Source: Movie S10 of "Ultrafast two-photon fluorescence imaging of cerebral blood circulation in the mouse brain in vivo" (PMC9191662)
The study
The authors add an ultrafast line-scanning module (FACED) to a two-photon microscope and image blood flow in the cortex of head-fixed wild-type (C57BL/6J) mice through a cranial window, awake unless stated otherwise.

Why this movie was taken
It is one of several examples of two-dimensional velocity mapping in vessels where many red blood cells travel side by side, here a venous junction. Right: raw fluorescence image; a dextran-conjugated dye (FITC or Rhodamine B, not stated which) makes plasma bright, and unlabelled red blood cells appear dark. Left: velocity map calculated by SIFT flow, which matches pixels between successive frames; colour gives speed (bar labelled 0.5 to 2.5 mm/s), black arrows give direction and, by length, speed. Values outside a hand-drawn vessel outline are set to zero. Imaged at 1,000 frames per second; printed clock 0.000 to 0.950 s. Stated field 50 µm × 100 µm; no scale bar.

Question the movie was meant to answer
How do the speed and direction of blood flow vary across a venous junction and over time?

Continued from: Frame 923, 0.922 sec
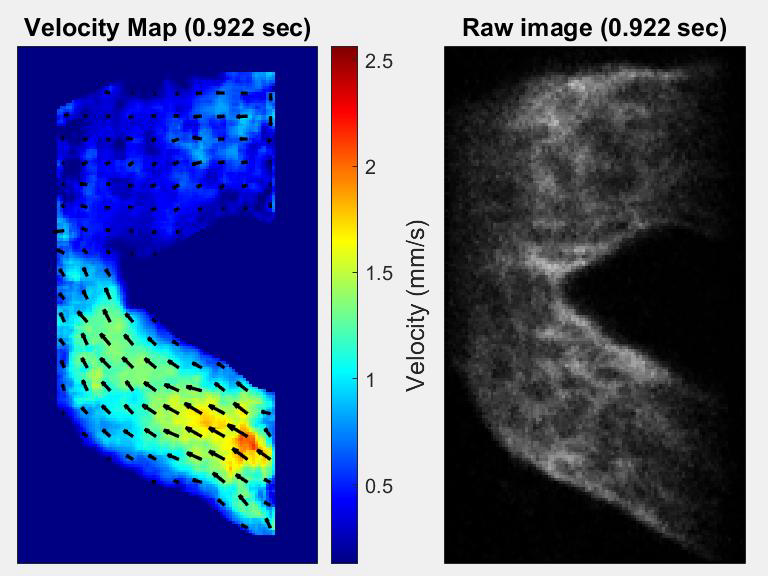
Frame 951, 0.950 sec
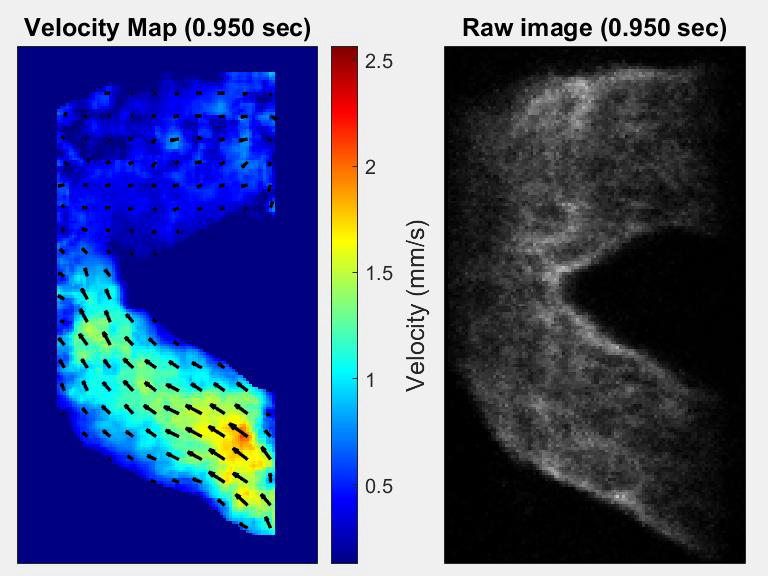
Both inflows ease as the movie ends. The fast core slips to about 1.8 to 1.9 mm/s near 0.94 s, and blood round the bend stays near 1.2 to 1.3 mm/s, with a faster spot further round. The slower branch breaks into patchy flow, and its upstream part falls to about 0.5 mm/s, its slowest of the movie. The fast branch's easing suits the next beat, but the record stops before a rebound.

On the wedge's fast side, a plasma patch slides tipward at about 0.6 to 1 mm/s and another follows. By 0.940 to 0.944 s a broken, curved plasma band spans the slower branch from its outer wall to the tip, but it is swept along with that branch's flow at about 0.4 mm/s, so the tip does not feed the wall. Cell-sized gaps in the fast branch return to finer mottling.

Over nearly one second, the junction keeps an unequal, laminar division of inflow. Both branches nevertheless slow by roughly a fifth along nearly the same course, while a ripple of about ten cycles per second, probably the heartbeat, runs through the fast branch. Neither branch narrows visibly, so a falling drive is likelier than local constriction in view; its cause is not shown.

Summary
Two cortical venule branches, each about 30 µm wide, drain toward a shared confluence around a wedge of tissue. Viscosity should keep the streams laminar, and the steady flow directions agree. The fast branch carries blood at about 1.8 to 2.3 mm/s in its core, briefly near 2.5 mm/s, slower near its walls and round the bend. The other branch stays mostly below 1 mm/s.

Both branches slow together by roughly a fifth over the movie. Averaged over the first and last 0.2 s, texture speed falls from about 1.93 to 1.65 mm/s in the fast core and from 0.80 to 0.68 mm/s upstream in the slower branch. On top of this, the fast branch rises and falls about ten times a second. Mapped core crests lie near 0.03, 0.13, 0.22, 0.32, 0.43, 0.52, 0.62, 0.74 and 0.83 s.

Red-cell packing alternates between fine mottling and coarse plasma gaps within tens of milliseconds. Plasma slides along both wedge walls, at about 1 mm/s on the fast side and 0.3 mm/s on the slower side, caps the tip and repeatedly extends between the streams, for example around 0.12, 0.58 and 0.82 s.

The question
The movie largely answers this. At 0.000, 0.162, 0.596, 0.770 and 0.950 s, one inflow is two to four times faster than the other, wall flow is slow, and fast blood turns round the wedge. Because the slower branch is at least as wide, it still brings about a third of the in-plane inflow. Directions are stable, apart from erratic arrows at the mask edges. Over time, speed changes in two ways: a slow decline shared by both branches, and a ripple of about 5% peak to trough at 10 cycles per second in the fast branch. That rate lies within the awake mouse heart range (8.1 to 10.6 per second, PMC12822393). Core and bend move together instead of with the roughly 20 ms delay of carried cells, so a pressure pulse is likely, though no heartbeat was recorded. The outflow cannot be fully judged, and flow tilted in depth reads too slow.

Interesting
1. The two inflows slow along nearly the same course although their quick fluctuations differ. Vessel widths do not change, so a shared driving or outlet pressure is probably falling, perhaps with breathing or arousal; a small shift of the imaging plane could contribute. Confident of the decline, unsure of its cause; longer recordings with breathing and pupil measurements would test it.

2. A cardiac-like ripple survives into the fast branch but is not detectable in the slower one. An arteriole in the same study swings about 40% with each beat, and another venous junction by several per cent, so damping across the capillaries is strong but incomplete. A ripple of less than about 3% either side of the mean would be missed in the slower branch. Moderately confident; simultaneous ECG would test it.

3. A plasma seam repeatedly forms at the tip and lengthens between the streams at about 0.4 to 0.7 mm/s (0.162, 0.820 s). Simulated confluences also form a cell-free region at the tip (PMC4735796). Bands reaching the slower branch's outer wall (0.744, 0.940 s) are swept past by its own flow, so the tip does not feed that wall. Confident of the seam; labelled red cells at several depths would show how far it keeps the streams' cells apart.

4. Fast blood loses about two thirds of its measured speed just beyond the wedge tip. Only about 60% of the in-plane inflow crosses the open side, so part of the outlet probably dives in depth, though low signal there could bias speeds. Moderately confident; a z-stack with three-dimensional velocimetry would test it.

